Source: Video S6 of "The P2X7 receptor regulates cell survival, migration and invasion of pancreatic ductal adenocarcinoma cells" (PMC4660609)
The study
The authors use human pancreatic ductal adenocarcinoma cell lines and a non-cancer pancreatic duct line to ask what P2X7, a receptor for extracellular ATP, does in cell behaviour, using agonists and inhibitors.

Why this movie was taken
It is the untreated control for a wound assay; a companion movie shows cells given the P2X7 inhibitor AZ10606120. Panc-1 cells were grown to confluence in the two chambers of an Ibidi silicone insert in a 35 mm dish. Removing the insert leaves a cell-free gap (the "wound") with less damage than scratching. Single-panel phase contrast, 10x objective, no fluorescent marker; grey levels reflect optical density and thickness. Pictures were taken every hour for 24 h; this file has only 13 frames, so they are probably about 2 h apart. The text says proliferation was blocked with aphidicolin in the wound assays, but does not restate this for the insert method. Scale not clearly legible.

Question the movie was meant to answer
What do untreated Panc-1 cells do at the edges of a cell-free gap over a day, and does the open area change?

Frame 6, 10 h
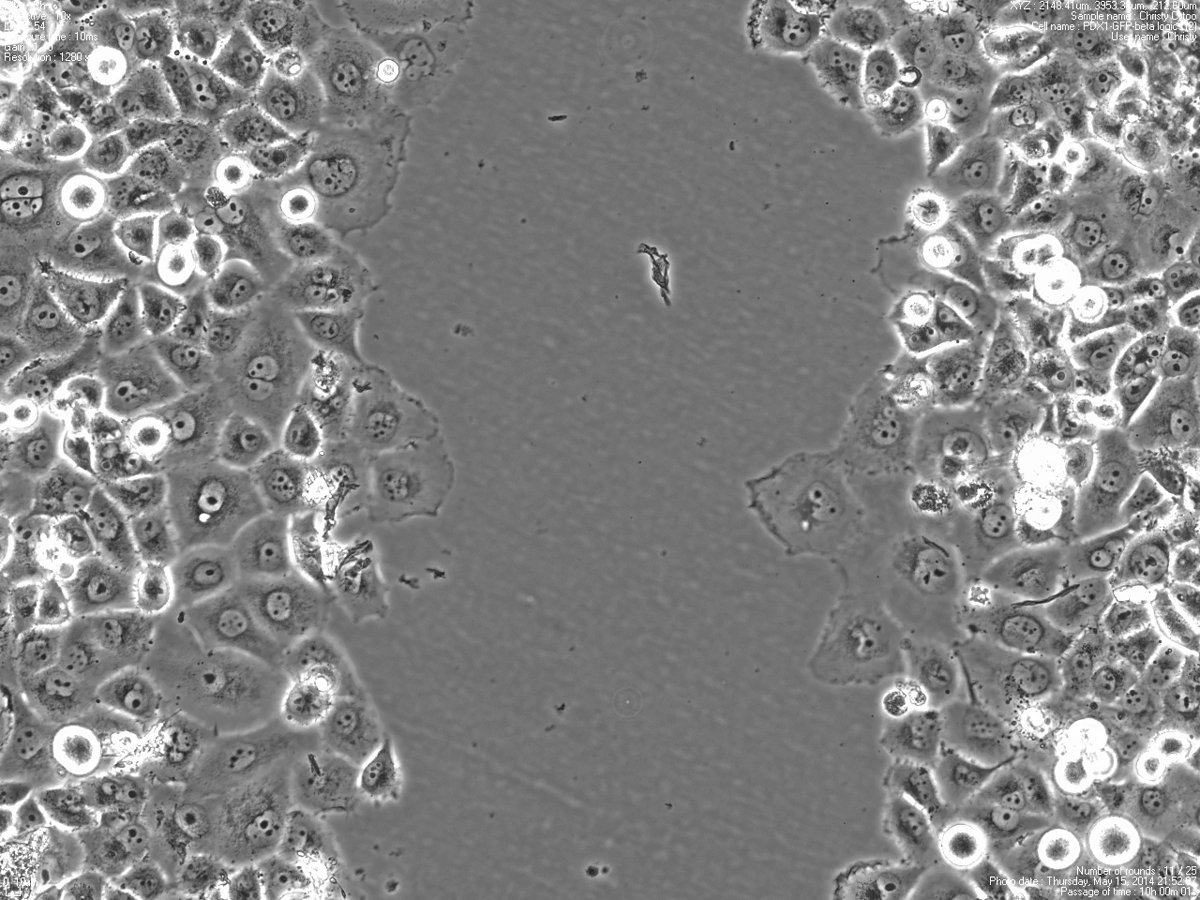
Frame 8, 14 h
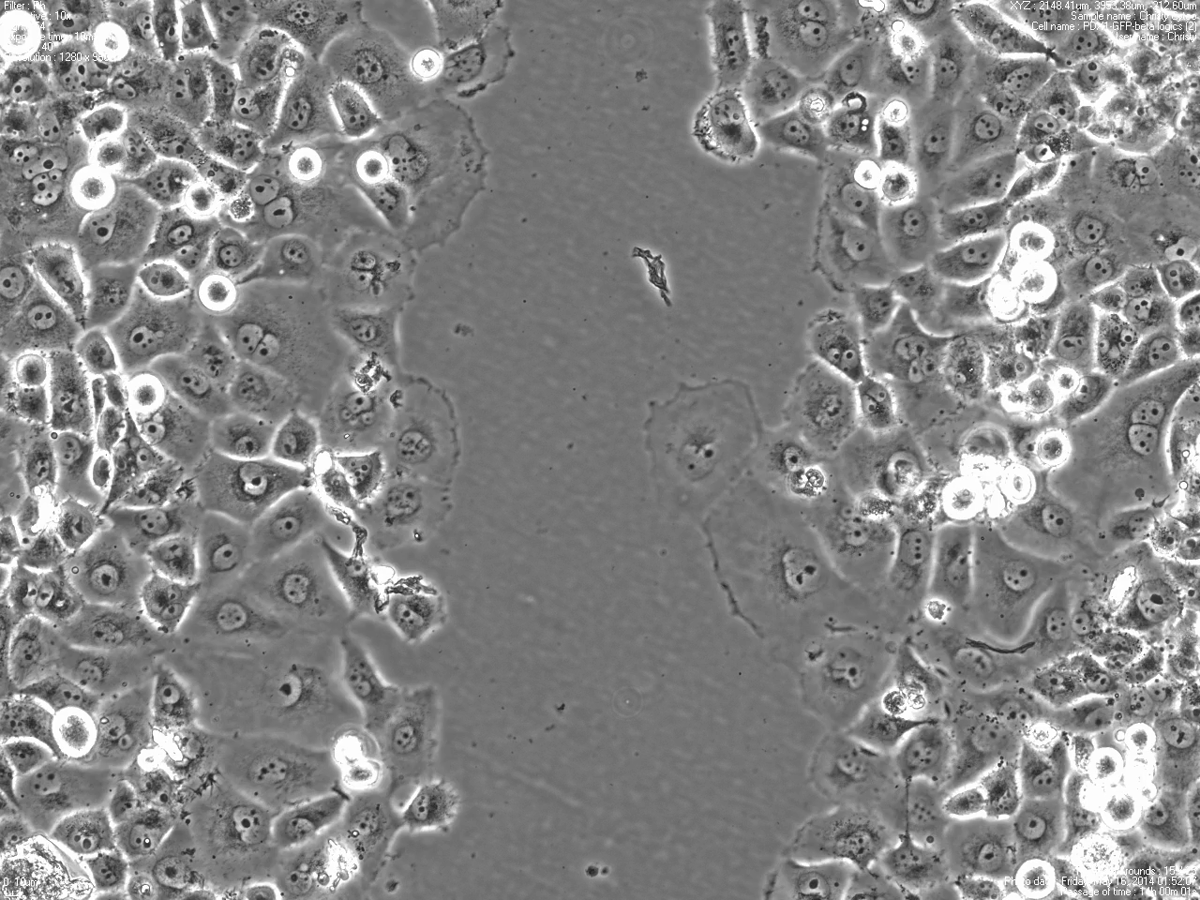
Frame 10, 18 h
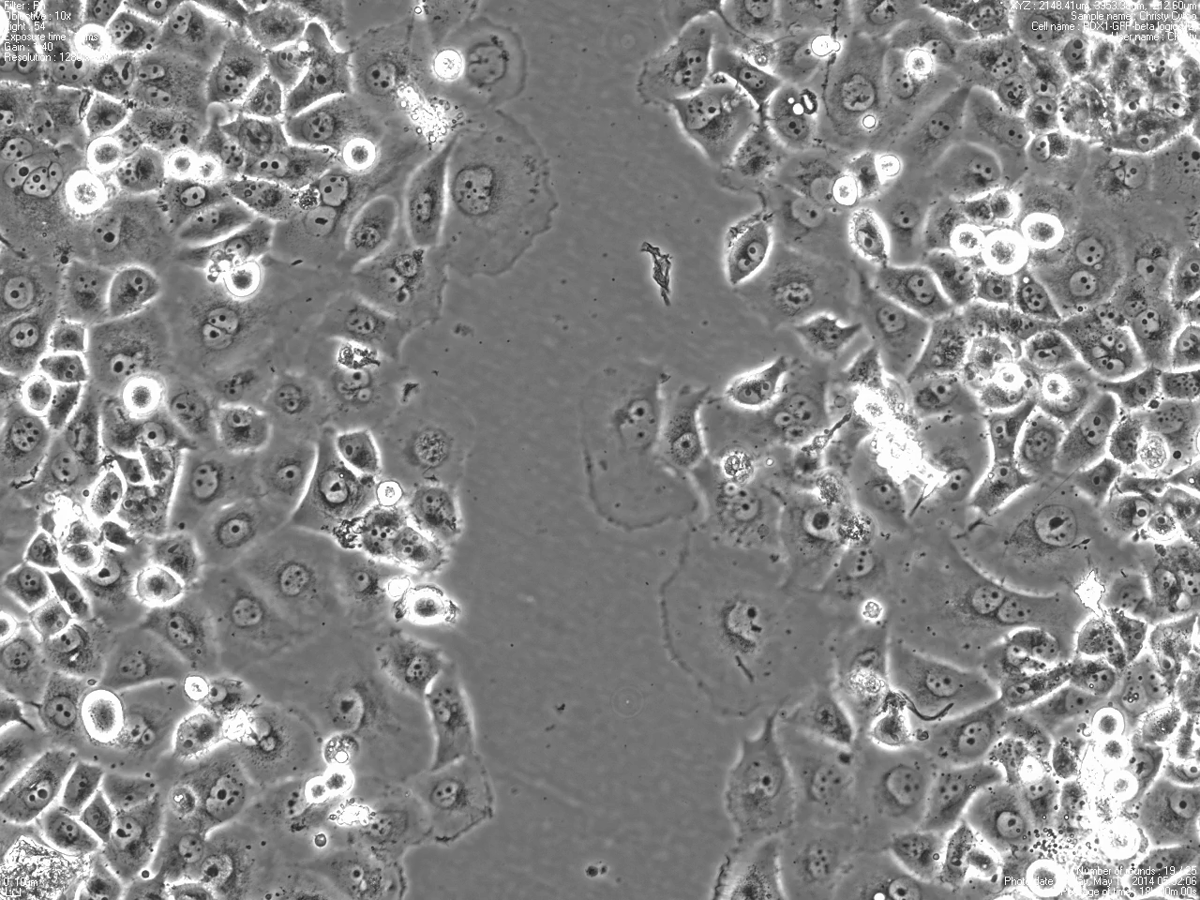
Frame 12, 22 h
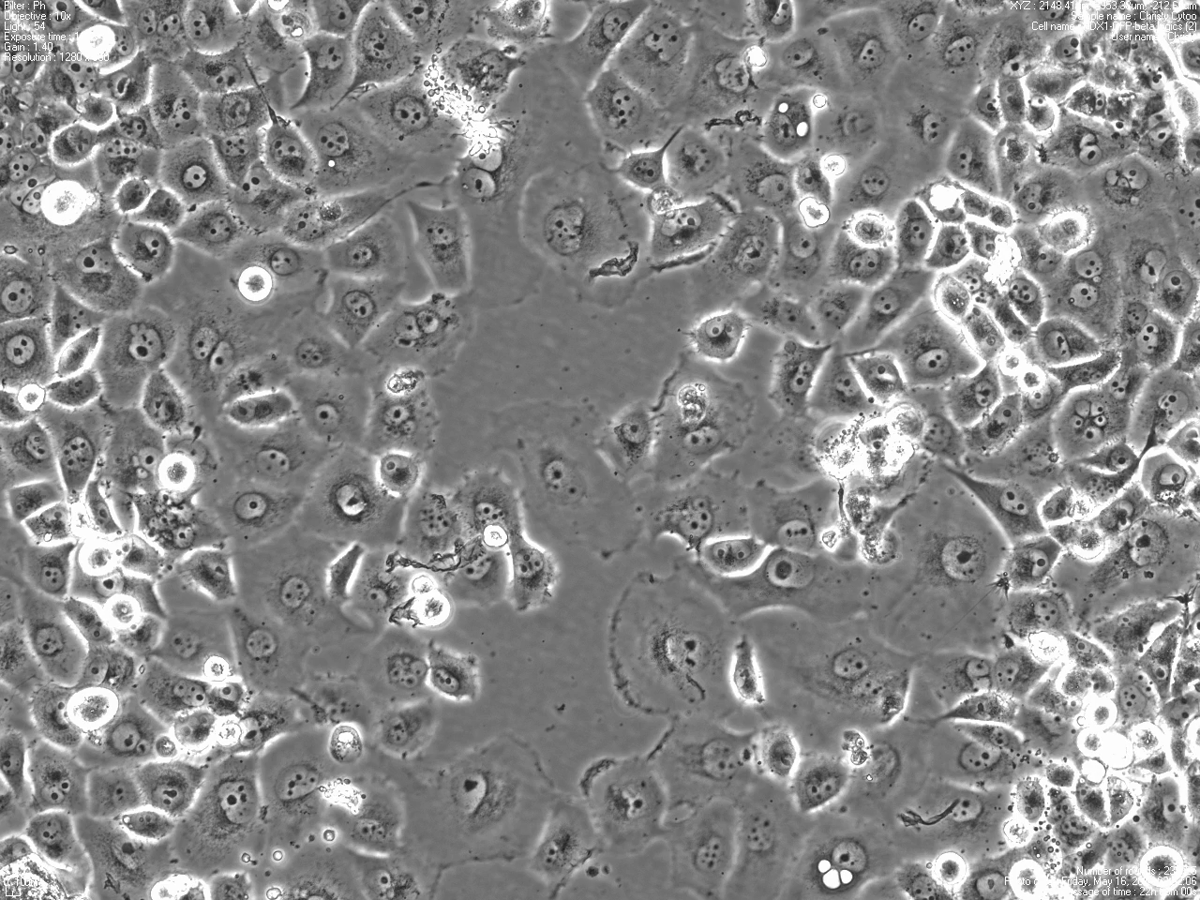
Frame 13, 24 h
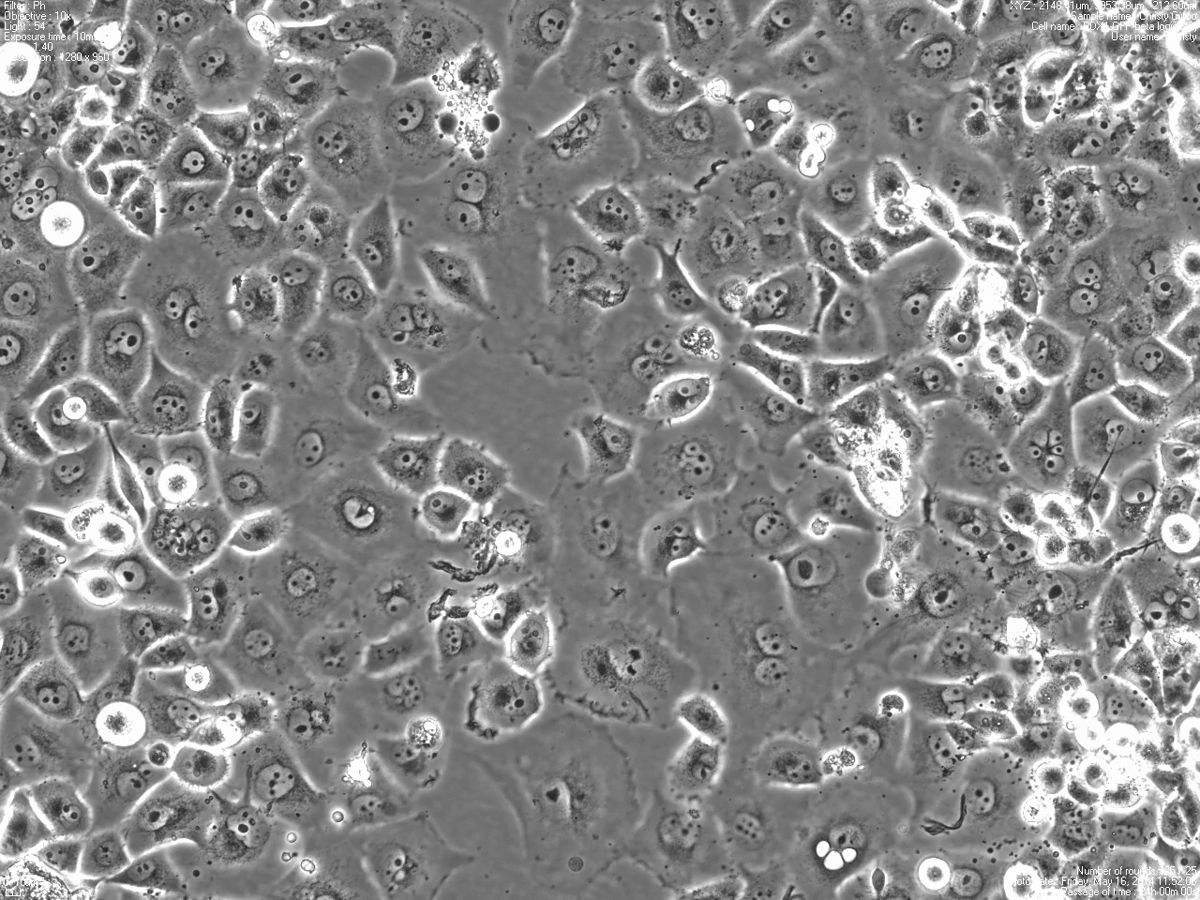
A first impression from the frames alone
The flat cell beside a disintegrating neighbour leaves its sheet and crosses alone soon afterwards. Frames: behind the top flat cell, a bright round cell breaks into refractile vesicles by 18 h. The flat cell had advanced steadily until then. It is well ahead of its neighbours at 20 h and meets the right sheet by 22 h, apparently separated from its own. Established: dying cells release ATP and other signals, and ATP can act on P2X7. Inference: local ATP may loosen contacts or speed this cell. Physical loss of a neighbour, or simple chance, explains it equally well. It is one event.

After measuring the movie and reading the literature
No shown link between cell death and crossing
In one event, a round cell bursts beside a large flat cell at the wound edge, but the flat cell was already speeding up, three of five other tracked cells took a faster step, and thin cell material seems to fill the space behind it.

The first reader proposed that a flat edge cell left its sheet and crossed the gap alone soon after a neighbour disintegrated, perhaps because ATP loosened it. The tests needed for cause (hourly frames, many dated deaths, matched death-free edge cells, an ATP sensor) cannot be run here. What follows is one cell, one death, one movie.

The death is real. A round bright cell touching the flat cell's nucleus blebs by 16 h and is a vesicle cluster at 18 h, on a 2 h clock confirmed by the stamps. It was already round and appears to have been perched, so it may not have been a spread member of the sheet; that is inference.

The speed evidence is mixed. The flat cell's nucleus moved 20-25 px per 2 h until 10 h, then 34, 42 and 47 until 16 h, and 31, 45 and 56 until 22 h. A rise therefore starts before blebbing, and the next step after blebbing is slower. Equal windows around 16 h give 41 and 44. Yet if the 14-16 h step is counted with the death, the means are 38 before and 45 after by hand, or 33.5 and 46.5 on the refined track, whose largest rise is in that interval. The outer rim rises at 10-12 h, not at death, but is fastest at 18-20 h. So an added effect of the death is neither shown nor excluded. In 3 of 5 other tracked cells at least one step exceeded 56; the two others, from the same left margin, were slower, and none is a death-free control.

Solitude is not supported. At 22 h an outlined, thin strip joins the left sheet to the flat cell. It is darker than all 1,390 empty tiles, but its texture is within the bare range (15% reach it) and it is not as bright as the flat cell's lamella. The outline, and cell material there at 24 h, make a thin follower likely.

In the inhibitor movie 2 edge cells do isolate on apparently bare ground, each near a round cell not seen to burst. This shows isolation can occur with inhibitor present; it gives no rate.

Fig. 8, which shows this experiment, plots only open area, and no passage found describes this event. Lamella-rich leaders ahead of followers are known (PMC6110746); neighbours of dying cells are reported to protrude toward the site, and apoptosis can start ERK waves, invisible here.

My reading is ordinary leader-cell migration with a coincidental death, about 75%. Nothing new is established; a death effect stays untested.

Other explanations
1. Dying-cell ATP acting through P2X7 speeds or frees the flat cell, about 6%. For: speed is higher after death in some windows; the paper shows less closure with AZ10606120 and more invasion with ATP or BzATP. Against: speed rose before blebbing and dropped straight after it; 2 cells isolate in the inhibitor movie, though how often is not compared. Untested directly.
2. Physical loss of a neighbour releases the cell, about 6%. For: contact until death. Against: the dying cell was already round and apparently perched, and its debris remains.
3. Another death signal (ERK waves, vesicles), about 6%. Not testable in phase contrast at 2 h.
4. Reverse order: the moving flat cell dislodges or harms the round cell, about 4%. The early rise and the contact fit; nothing tests it.
Remaining few per cent: tracking or identity error.

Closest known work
Nearest opened: PMC6110746 (abstract and introduction): leaders with large lamellae move ahead at epithelial margins and are selected by follower pulling. Same: lamella-rich leader ahead of followers. Different: no dying neighbour, other cells. Nothing is left as established new here; a death effect would be, but is untested.
PMC4660609 (source, opened): same assay; open area only, no per-cell or death-linked analysis.
PMC7810754 (opened): neighbours of an apoptotic MDCK cell protrude TOWARD it; opposite direction, no free edge.
PMC11308913 (opened): apoptosis triggers ERK/Akt waves in neighbours; no edge departure.
PMC12528690 (opened): dying adherent cells leave substrate-bound vesicles; partial resemblance to the debris, which may be ordinary apoptotic bodies.
PMC12071985 (listing only): P2Y2, ATP-dependent calcium and junctional actin in breast tumour dissemination; not opened.

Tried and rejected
My first draft called the mean speed unchanged; that holds for one window only, and other windows show a rise. It also said several inhibitor-movie cells separate; a closer look leaves 2 isolated cells, both near round cells, while the leading cell at frames 12-13 keeps a thin tail and the frame 7 pair touches the sheet. A left-margin cell beside undated debris was slow (9-25 px), but is no longer used against ATP because the debris was not dated.
Texture-based gap segmentation runs behind thin lamellae from frame 8 and loses the upper gap by frame 11; not used late. The rim finder drifts to interior specks at frames 9-11. Template matching was weak for several cells. The binucleate follower may have jumped about 120 px at 20-22 h; its identity was uncertain and it is not counted.

